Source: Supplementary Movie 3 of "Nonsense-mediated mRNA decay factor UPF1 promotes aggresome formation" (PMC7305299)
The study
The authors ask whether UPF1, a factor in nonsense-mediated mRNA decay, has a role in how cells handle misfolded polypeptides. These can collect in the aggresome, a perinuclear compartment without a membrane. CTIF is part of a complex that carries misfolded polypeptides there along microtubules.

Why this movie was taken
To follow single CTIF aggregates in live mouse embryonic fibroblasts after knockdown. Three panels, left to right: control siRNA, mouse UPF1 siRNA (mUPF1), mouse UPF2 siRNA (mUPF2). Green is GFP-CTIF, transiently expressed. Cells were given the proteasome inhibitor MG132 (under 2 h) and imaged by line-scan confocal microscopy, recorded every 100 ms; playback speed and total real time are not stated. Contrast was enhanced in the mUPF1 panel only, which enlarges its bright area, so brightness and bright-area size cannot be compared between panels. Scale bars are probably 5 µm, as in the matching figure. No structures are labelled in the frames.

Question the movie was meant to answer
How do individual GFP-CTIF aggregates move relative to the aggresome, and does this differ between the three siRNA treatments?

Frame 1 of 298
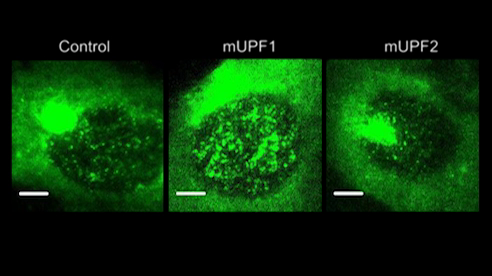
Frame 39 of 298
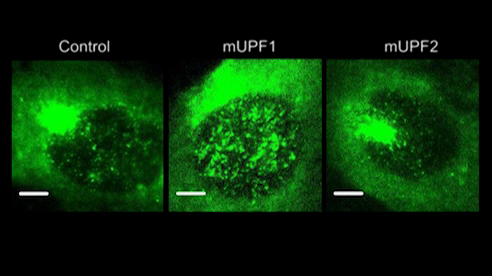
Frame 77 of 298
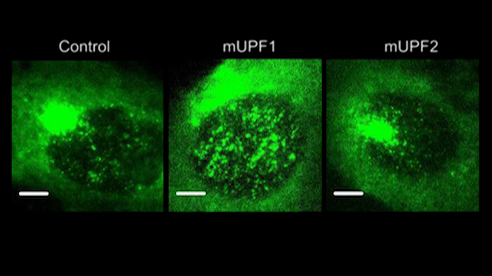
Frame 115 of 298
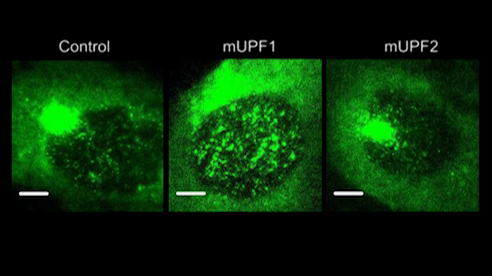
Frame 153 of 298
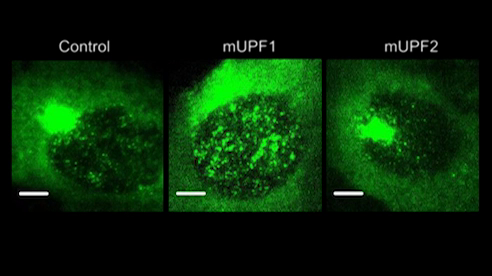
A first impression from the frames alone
Mobility appears to depend on assembly size: clusters stay put, fine puncta run, and the control cluster leaves in pieces. Seen: the control cluster is compact to about frame 77, irregular and star-like at 85-153, loose by 162-204, drawn out at 213-221 and largely gone by about 250, with puncta leaving it. It does not travel as one body. In the UPF1-depleted cell the large clumps persist for the whole movie although gaps open and close within them, and only fine puncta make runs. Inference: breaking an assembly into small units may be the step that permits transport. UPF1 loss might then act by keeping assemblies clustered rather than by weakening motors. UPF1 is known to be an ATP-dependent RNA helicase, so loss of RNA or protein remodelling is one speculative route. Different depth or aggregate size in a single cell is the plain alternative.

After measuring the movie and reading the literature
One resting CTIF cluster empties in runs
In one control cell, a resting clump of CTIF aggregates kept its signal for about 22 seconds and then lost most of it within 2 to 3 seconds as pieces left along a shared curved path, but nothing measured here shows that piece size explains why aggregates in the UPF1-depleted cell hardly moved.

The first reader saw a control cluster that leaves in pieces and UPF1-depleted clumps that stay, and proposed that assembly size decides who moves. The tests that would decide this, true size in many cells and UPF1 rescue, cannot be run on one cell per treatment. What follows is one event and a three-cell comparison.

The control cluster rests in place with half a pixel of drift or less. Its signal does not fade through the middle of the movie as described. Corrected for bleaching, it rises until about frame 220, then falls from 0.245 to 0.064 in about 3 s, more than any earlier 2 s change at all eight aperture settings. A kymograph shows a small departure near frame 192, a dim one near 218 and a bright one at 228-239, at about 2.8 µm/s. The bright body has 2.8 times the signal of a median punctum but is no wider. The cluster loses about as much as the body carries; the receiving site gains less, briefly and with noise. Only 1 of 8 assemblies measured emptied this way.

In the UPF1-depleted cell the large clump barely changes in 25 s, but many fine puncta also persist (0.58, against 0.32 across the control oval). Runs occur in 1 of 266 tracks, against 21 of 221 in control and 36 of 249 with UPF2 depleted. Size evidence is mixed. Control brightness and both width tests include no effect, while in the UPF2 cell the brightest third runs less, brighter runs are slower in all three cells, and control runs skew dim. A modest size effect is possible. It is not shown to explain the UPF1 cell, where puncta of every brightness class rarely run, although enhanced contrast makes matching imperfect. Resting clusters occur without UPF1 depletion in Movies 1 and 2.

I favour ordinary motor-driven unloading for the control event; motor, track and trigger are untested. For the UPF1 cell I lean, at under even odds, to fewer particles starting runs. That matches the authors' fewer, less directed runs at unchanged speed (Fig 6; S11), and microtubules are present after knockdown (S12). The chief rival is position: the static puncta fill the nuclear oval and may lie in another layer.

The nearest opened work outside the source is polyglutamine clusters that fragment and occasionally run. What is left as new is a single emptying cluster.

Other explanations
1. Size gates transport and UPF1 loosens assemblies (first reader). For: UPF1 clumps stay; control runs skew dim; brighter runs slower in all three cells; UPF2 brightest third runs less. Against: the largest piece leaving was 2.8 times median brightness; control brightness and both width tests give no clear effect; fine UPF1 puncta are also largely static; resting clusters occur without UPF1 depletion; authors describe UPF1 loss as dispersing aggresomes. A modest size effect is not excluded; as the explanation of UPF1, 15%.
2. Different compartment or depth: UPF1 puncta fill the nuclear oval and may be nuclear or in another layer. For: dense pattern confined to the oval; no nuclear or z reference. Against: straight runs cross the oval (Fig 6b), though these could lie in another layer from the static puncta. 30%.
3. Contrast and crowding hide motion. Against: injection recovery 0.67-0.85. 5-10% as full cause.
4. Damaged microtubules. Fig S12 shows networks present after mUPF1 siRNA in fixed MEFs, but a reviewer doubted MTOC shape. Under 10%.
5. Cluster loss by defocus or bleaching. Against: visible body on a kymograph, no drift. About 5%.
6. The bright body is several bunched particles, or is increased by newcomers, rather than a fragment. Cannot be separated; 50%.

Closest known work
Nearest: PMC7305299 (opened), the source: UPF1 changes run frequency and direction. Left as new: one resting cluster that empties in runs.
PMC6322900 (opened, passages): polyQ clusters fuse and fragment, about 3% move directionally at about 1 µm/s. Same: small clusters break up and some are transported. Differs: protein, diffusion dominant, no emptying store in the passages read.
PMC5467238 (opened, passages): CED complex moves small aggregates; losing it disperses aggresomes. No emptying cluster seen there.
PMC10558514 (opened, passages): YTHDF2, recruited through UPF1, raises dynein interaction and movement; favours motor coupling.
PMC5196439 (opened, passages): cites UPF1 ATPase-dependent mRNP disassembly, the precedent for the speculative route. The cited paper, PMC3357093, could not be opened.
PMC12059050 (abstract only): p97/VCP in piecemeal aggresome autophagy; clearance, not transport.

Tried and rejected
Run directions in a check mixed cropped and full-frame coordinates; corrected in a check. Run totals depend on settings (46/13/28 before bleaching correction in a check/28 after). The first tracker suggested brighter control puncta run more, confounded by track length; replaced by 5-frame windows. Segmentation in a check found no UPF1 clump because its threshold scaled with crowding; not used. UPF1 brightness percentiles are floor-limited by a high static threshold, so '13 of 14 dim' partly reflects detection. The first statement that the accounting closes was too strong: the receiver gain is smaller, noisy and brief, and two small apertures weaken the step. Drift, bleaching and splices rejected as causes. Searches on size-dependent aggregate transport found nothing closer.

